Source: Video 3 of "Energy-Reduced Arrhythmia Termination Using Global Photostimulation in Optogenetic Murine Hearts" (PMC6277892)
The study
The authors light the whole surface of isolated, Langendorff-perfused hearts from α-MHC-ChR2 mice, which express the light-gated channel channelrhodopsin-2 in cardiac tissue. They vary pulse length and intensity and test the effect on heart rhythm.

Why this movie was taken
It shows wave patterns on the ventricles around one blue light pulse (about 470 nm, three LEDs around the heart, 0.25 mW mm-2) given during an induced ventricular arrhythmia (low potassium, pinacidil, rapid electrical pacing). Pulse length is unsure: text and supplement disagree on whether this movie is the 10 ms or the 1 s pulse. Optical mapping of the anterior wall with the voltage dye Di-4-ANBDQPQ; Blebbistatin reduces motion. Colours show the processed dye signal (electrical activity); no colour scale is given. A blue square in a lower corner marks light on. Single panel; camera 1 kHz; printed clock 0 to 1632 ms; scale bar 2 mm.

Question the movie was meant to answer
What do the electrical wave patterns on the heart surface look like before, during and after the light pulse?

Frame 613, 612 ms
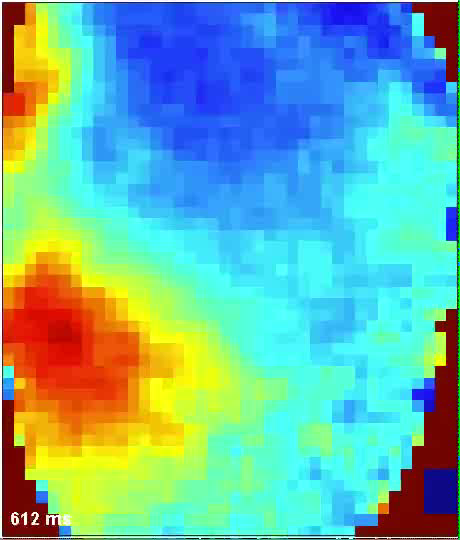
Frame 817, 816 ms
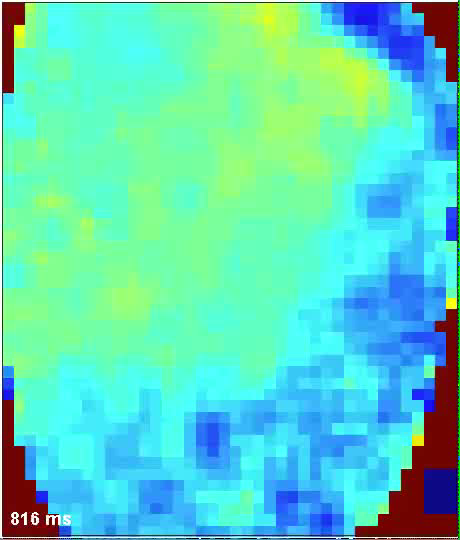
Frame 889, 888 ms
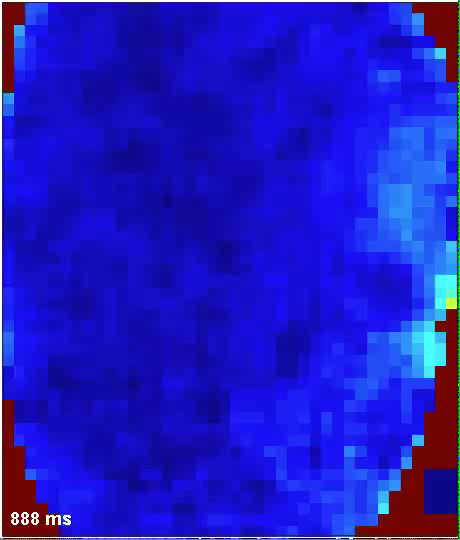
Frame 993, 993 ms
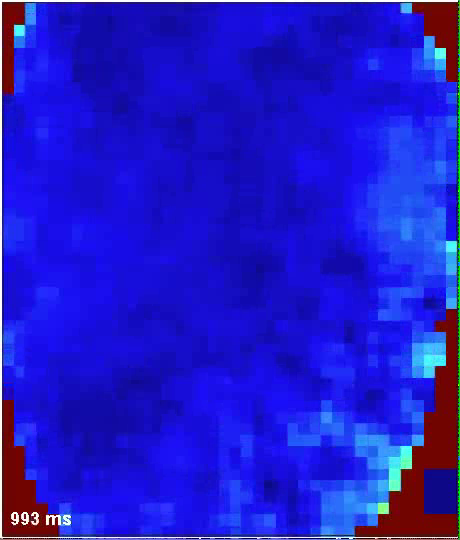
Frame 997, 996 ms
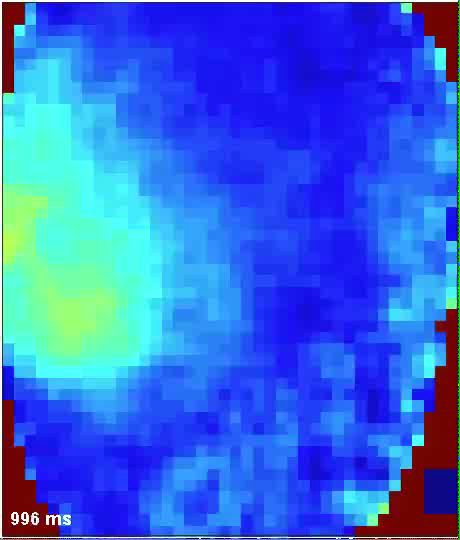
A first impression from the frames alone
A strip of the opposite flank stays raised in diastole during light, where the waves fail. While the rest of the wall is at its lowest, a strip along the opposite flank stays at a higher resting level (606, 888, 933, 978, 993 and 1107 ms). It is weaker and narrower by 1119 to 1152 ms and absent at 1632 ms with light off. The arrhythmic waves fade at or before this strip. ChR2 current holding this muscle partly depolarised would predict a raised resting level, poor sodium channel recovery and local conduction failure, and ChR2 desensitisation could explain the weakening. The strip may be the nearest thing in the movie to a direct sign of the light acting on voltage, because the global baseline shift goes the opposite way. Uneven blue light from one LED, or curvature at the edge, could produce the same pattern optically.

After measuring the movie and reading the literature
Light-blocked edge strip in an optogenetic mouse heart
In one recording, muscle along one edge of a light-sensitive mouse heart stopped following the fast abnormal rhythm while blue light was on, then gave two small, slow, long beats from a raised baseline and recovered in the first beat after the light; the failed response is well supported, but the raised baseline may be partly optical.

This is one heart, one recording and one long pulse. No ChR2-negative heart, light map, microelectrode or second long-pulse movie exists here, so voltage and mechanism cannot be proved.

The strip is real in the pixels. Before light the right flank matched midwall at its floor (0.38 each, in units of each pixel's own range) and gave 4 of 4 full beats. In light its quiet floor stayed 0.17 above midwall at 860-940 ms and 0.11 just before light-off; later, unlit, it lay slightly below. The square runs from 219 to about 1285 ms, so this is the 1 s pulse.

The floor is the weakest evidence. A large blue-light step was subtracted (Fig. S1), residues of it remain at on and off, and every pixel is normalised to itself. Some floor offset persisted at 1291-1303 ms, when the next flank beat was already fast. Elsewhere, a patch of the left half had long beats in light with no raised floor.

The lost response is stronger. In the lit arrhythmia the left wall fired ten times. Within the strip, the signal locked to those waves fell from about 0.9 of left-wall amplitude to 0.02-0.04. Peak counts there vary with threshold, but a copy of the left trace dimmed to 15% with flank noise would still show all ten at the threshold used. The two lit sinus beats did enter the strip: about a third of normal amplitude in the first, rise 8.5 and 6.0 ms, APD50 43 and 35 ms. At 1560 ms, unlit, these were 3.8 and 18 ms; midwall rise was 3.6-3.8 ms in all three. The first post-light beat looked fast and short everywhere, so its shape is less trustworthy. Movie 2, with a 10 ms pulse, has full flank beats and no comparable strip.

An additive error cannot slow a beat or remove one. Dye crosstalk can shrink amplitude, but in the nearest study light did not alter beat shape in control hearts with this dye. That study, PMC9054908, reports the same signature for weak sustained ChR2 current, and PMC10196067 makes regional versions on purpose.

I infer an uneven effect of sustained light. More light, more opsin or thinner wall on that side are all untested, as are desensitisation and any role in stopping the arrhythmia. The source paper shows the event in Fig. 6, speaks of waves pushed to the boundaries and speculates about lasting depolarisation, but does not describe the strip in what I read. It is a new case of a known effect.

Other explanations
1. Imperfect crosstalk subtraction makes the whole finding. For: on/off residues everywhere (light-off step midwall +0.12, flank +0.08, lower-right strip +0.27); the transient at 1287 ms correlates with floor excess (rho 0.61). Against: a constant cannot slow the rise, prolong APD or delete beats. It may dominate floor height (about 45%); about 8% for everything.
2. Blue-excited dye signal shrinks apparent amplitude. For: stated for this dye at 470 nm (PMC9054908). Against: control-heart AP shape unaffected there; dimming to 15% still leaves 10 of 10 waves, and locked response fell to 2-4% while sinus beats kept about a third. A mixture of blue- and red-excited signals from different depths could distort shape and is not excluded. Likely contributor to amplitude; about 8% as sole cause.
3. Saturation or display compression. Against: noise not reduced; Fig. S1 counts rise only about 10% (example pixel or trace, not the flank). Under 3%.
4. Slow recovery, ischaemia or drift independent of light. Against: onset within a cycle of light-on, normal by the unlit beats, no strip in movie 2. About 7%; one pulse cannot exclude coincidence.
5. Edge curvature alone. Against: same pixels behave normally unlit. Curvature may shape light dose.
6. Rate-dependent functional block that happens to sit there. Fits the fast waves, not the two abnormal slow beats. About 5%.

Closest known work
NEAREST: PMC9054908 (opened, passages): weak sustained 470 nm light in ChR2 mouse myocytes and hearts depolarises rest, lowers amplitude and rise slope, prolongs APD and slows conduction, by region and reversibly, with no effect in control hearts; attributed to partial sodium-channel inactivation; warns that 470 nm also excites di-4-ANBDQPQ. Differs: controlled pacing/VT circuits and chosen light patterns.
PMC10196067 (opened, passages): deliberate light patterns make left/right and base/apex gradients; notes curvature makes surface light uneven.
PMC6563676 (opened, passages): reviews conduction block by constant ChR2 depolarisation.
PMC7840178 (opened, passages): simulated light gradients raise resting potential and drift spirals.
PMC10729946 (opened, passages): same setup, slow termination by core dissolution; no strip in the passages read.
LEFT AS NEW: only that, in one heart under nominally global light, such a zone appeared unplanned during an arrhythmia that later stopped.

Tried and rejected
Standard jet inversion gave large residuals and false plateaus; palette refitted. Light-off assumed at about 1226 ms was wrong. Simple per-pixel mean matching does not fit (lit minus unlit mean -0.02 flank, -0.29 lower-right strip). Saturation or gain loss rejected by noise. The lower-right strip and upper-right corner are offset in the dark too and were not used. My earlier '4-5 of 10' peak count was threshold-dependent (0 to 8), so it is replaced by the locked response. ROI rise times (10.3, 6.2 ms) partly reflected averaging over the ROI; per-pixel medians are 8.5, 6.0 ms. No conduction-velocity claim. The 1287 ms transient is not an irradiance map. A dye-crosstalk search found nothing direct; PMC9054908 supplied it.

